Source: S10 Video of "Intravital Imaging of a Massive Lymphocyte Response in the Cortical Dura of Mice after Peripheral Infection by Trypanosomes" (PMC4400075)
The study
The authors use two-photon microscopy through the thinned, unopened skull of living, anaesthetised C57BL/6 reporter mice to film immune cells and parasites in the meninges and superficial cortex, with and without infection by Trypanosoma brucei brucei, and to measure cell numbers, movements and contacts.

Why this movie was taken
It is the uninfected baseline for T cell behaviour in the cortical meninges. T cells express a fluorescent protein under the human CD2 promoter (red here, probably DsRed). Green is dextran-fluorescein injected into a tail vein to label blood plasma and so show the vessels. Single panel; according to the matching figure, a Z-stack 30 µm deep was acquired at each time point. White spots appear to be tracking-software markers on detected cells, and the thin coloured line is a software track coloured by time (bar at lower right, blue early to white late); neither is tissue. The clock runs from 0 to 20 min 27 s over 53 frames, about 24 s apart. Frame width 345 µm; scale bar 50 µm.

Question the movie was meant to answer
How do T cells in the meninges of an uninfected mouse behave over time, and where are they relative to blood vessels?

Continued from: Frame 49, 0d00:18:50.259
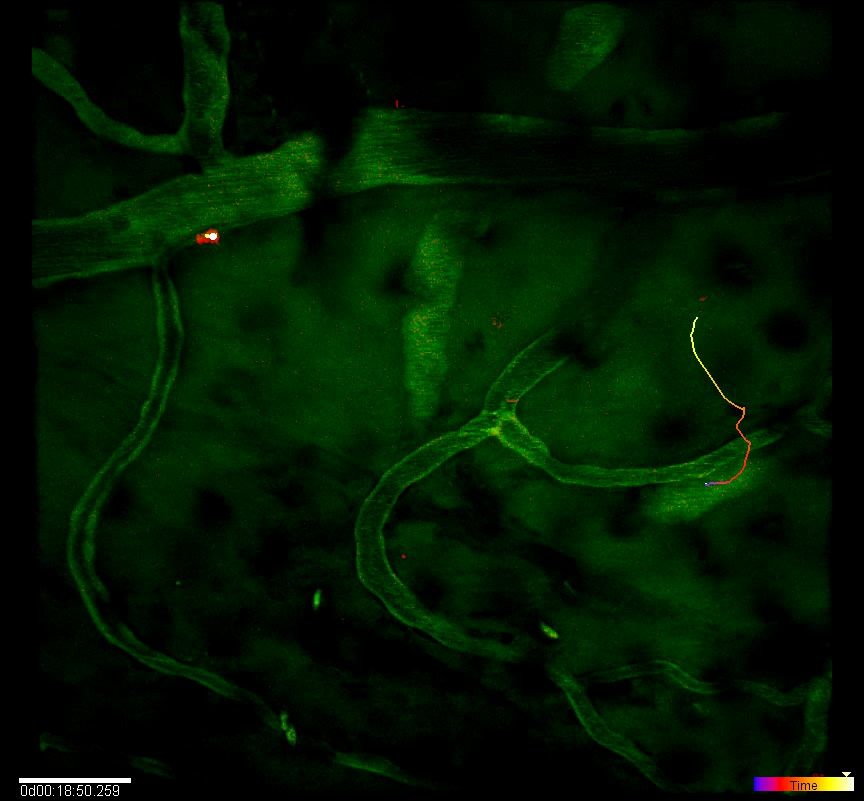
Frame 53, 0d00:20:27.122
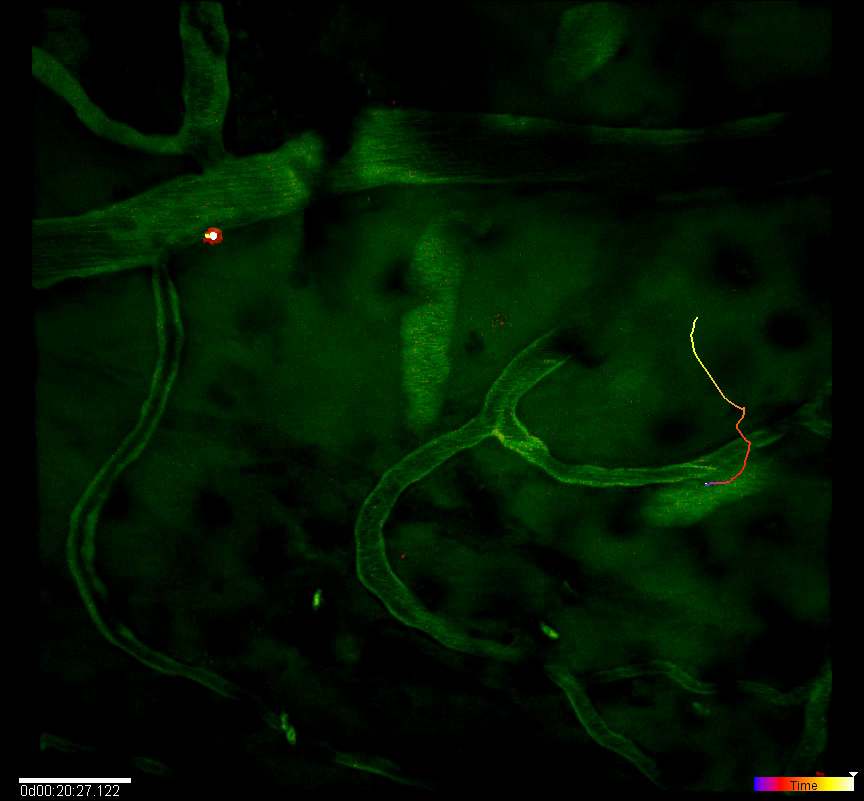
The branch-side T cell has left the imaged depth, or become too dim to detect: its reporter signal beyond the end of the track is gone by 19 min 14 s and does not return. With no fragments seen, migration or tissue drift in depth is likelier than death. While tracked, it covered about 100 µm in 17 min (average near 6 µm/min).

The trunk-side T cell draws in its lobe and is nearly round by 19 min 38 s. Its centre shifts only about 2 µm, so it ends the recording resident at the wall, perhaps held by adhesion. The faint third cell stays put. The dark body beside it keeps its place with an irregular, lobed outline, so it could be a sedentary unlabelled cell changing shape, or a structure shifting slightly in depth.

Dye in the main vessels is now about a quarter to a third dimmer than at the start, while the tissue glow between them has hardly changed. Plasma clearance, bleaching or a depth shift could each explain this. The hazy segments, which are strongest now, keep sharp vessel-like sides.

This uninfected field therefore holds few T cells, one roaming independently of vessels and one staying beside a vessel, among unlabelled cells that also move, with no convincing growing leak.

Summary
In this uninfected mouse, a few T cells share the meninges with perfused vessels, and they behave differently. The branch-side T cell starts beside a small branch, changes shape, then creeps alongside it until about 5 min. It crosses the branch in projection between about 7 and 9 min, slows, turns sharply near 11 min and runs into tissue between vessels. It covers about 100 µm of path and about 75 µm net in 17 min (average near 6 µm/min), with signal often leading or trailing the tracking marker, probably as actin extends the front and contraction retrieves the rear. It vanishes by 19 min 14 s, probably through a depth change. The trunk-side T cell extends and withdraws lobes throughout but ends within about 2 µm of its start. The faint third cell drifts roughly 7 µm, mostly in the first 7 min, so it may creep slowly. Dark bodies, probably unlabelled leukocytes, also cross the tissue, some faster than the T cell. Vessels keep sharp edges. Late hazy patches look like vessels at other depths. The glow between vessels may include dye that has already left leaky dural vessels, so slow leakage is not excluded.

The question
The movie answers partly. T cells are sparse, and their behaviour ranges from residence to intermittent patrol. Frames from 0 to 5 min 7 s show the branch-side cell beside the small vessel. By 9 min 23 s it is across the branch, and at 13 min 20 s it is crawling away, later reaching about 50 µm from it. Vessel proximity is therefore not required. All these frames show the trunk-side cell at the wall and the faint third cell between vessels. The 30 µm projection cannot separate luminal, perivascular and overlying positions, nor dura from the layer beneath, and only one labelled cell clearly migrates in one field, so typical speeds or proportions cannot be inferred.

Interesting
1. The trunk-side T cell sends lobes both ways along the wall without leaving. This could be scanning of perivascular antigen-presenting cells, or adhesion inside the lumen. I am confident of the behaviour, not the cause. Label endothelium and antigen-presenting cells, examine single optical planes, and block LFA-1 or VLA-4.

2. Dark bodies migrate through the glowing tissue: about 15 µm in the first 95 s, about 48 µm from 5 min 30 s to 9 min past a large dark gap, and about 18 µm near 12 min. Unlabelled cells appear dark in this way when dye fills the interstitium (PMC8341626). Because their surroundings do not shift, I am fairly confident they are motile cells, but not of their type. A slower one lies where the branch-side T cell pauses and turns, so a contact is possible. Spontaneous pauses also occur without contact (PMC5747518). Repeat in mice with labelled myeloid cells, using single planes.

3. Several compact bright bodies in the dye channel, beside or between vessels, hold position throughout, as do two 2–3 µm reporter specks. The bodies could be phagocytes that took up dextran, autofluorescent cells, or vessels seen end-on; the specks could be debris or autofluorescence. Confidence in their persistence is high, in their identity low. Image before dye injection, examine single planes, and stain afterwards for the macrophage marker CD206.

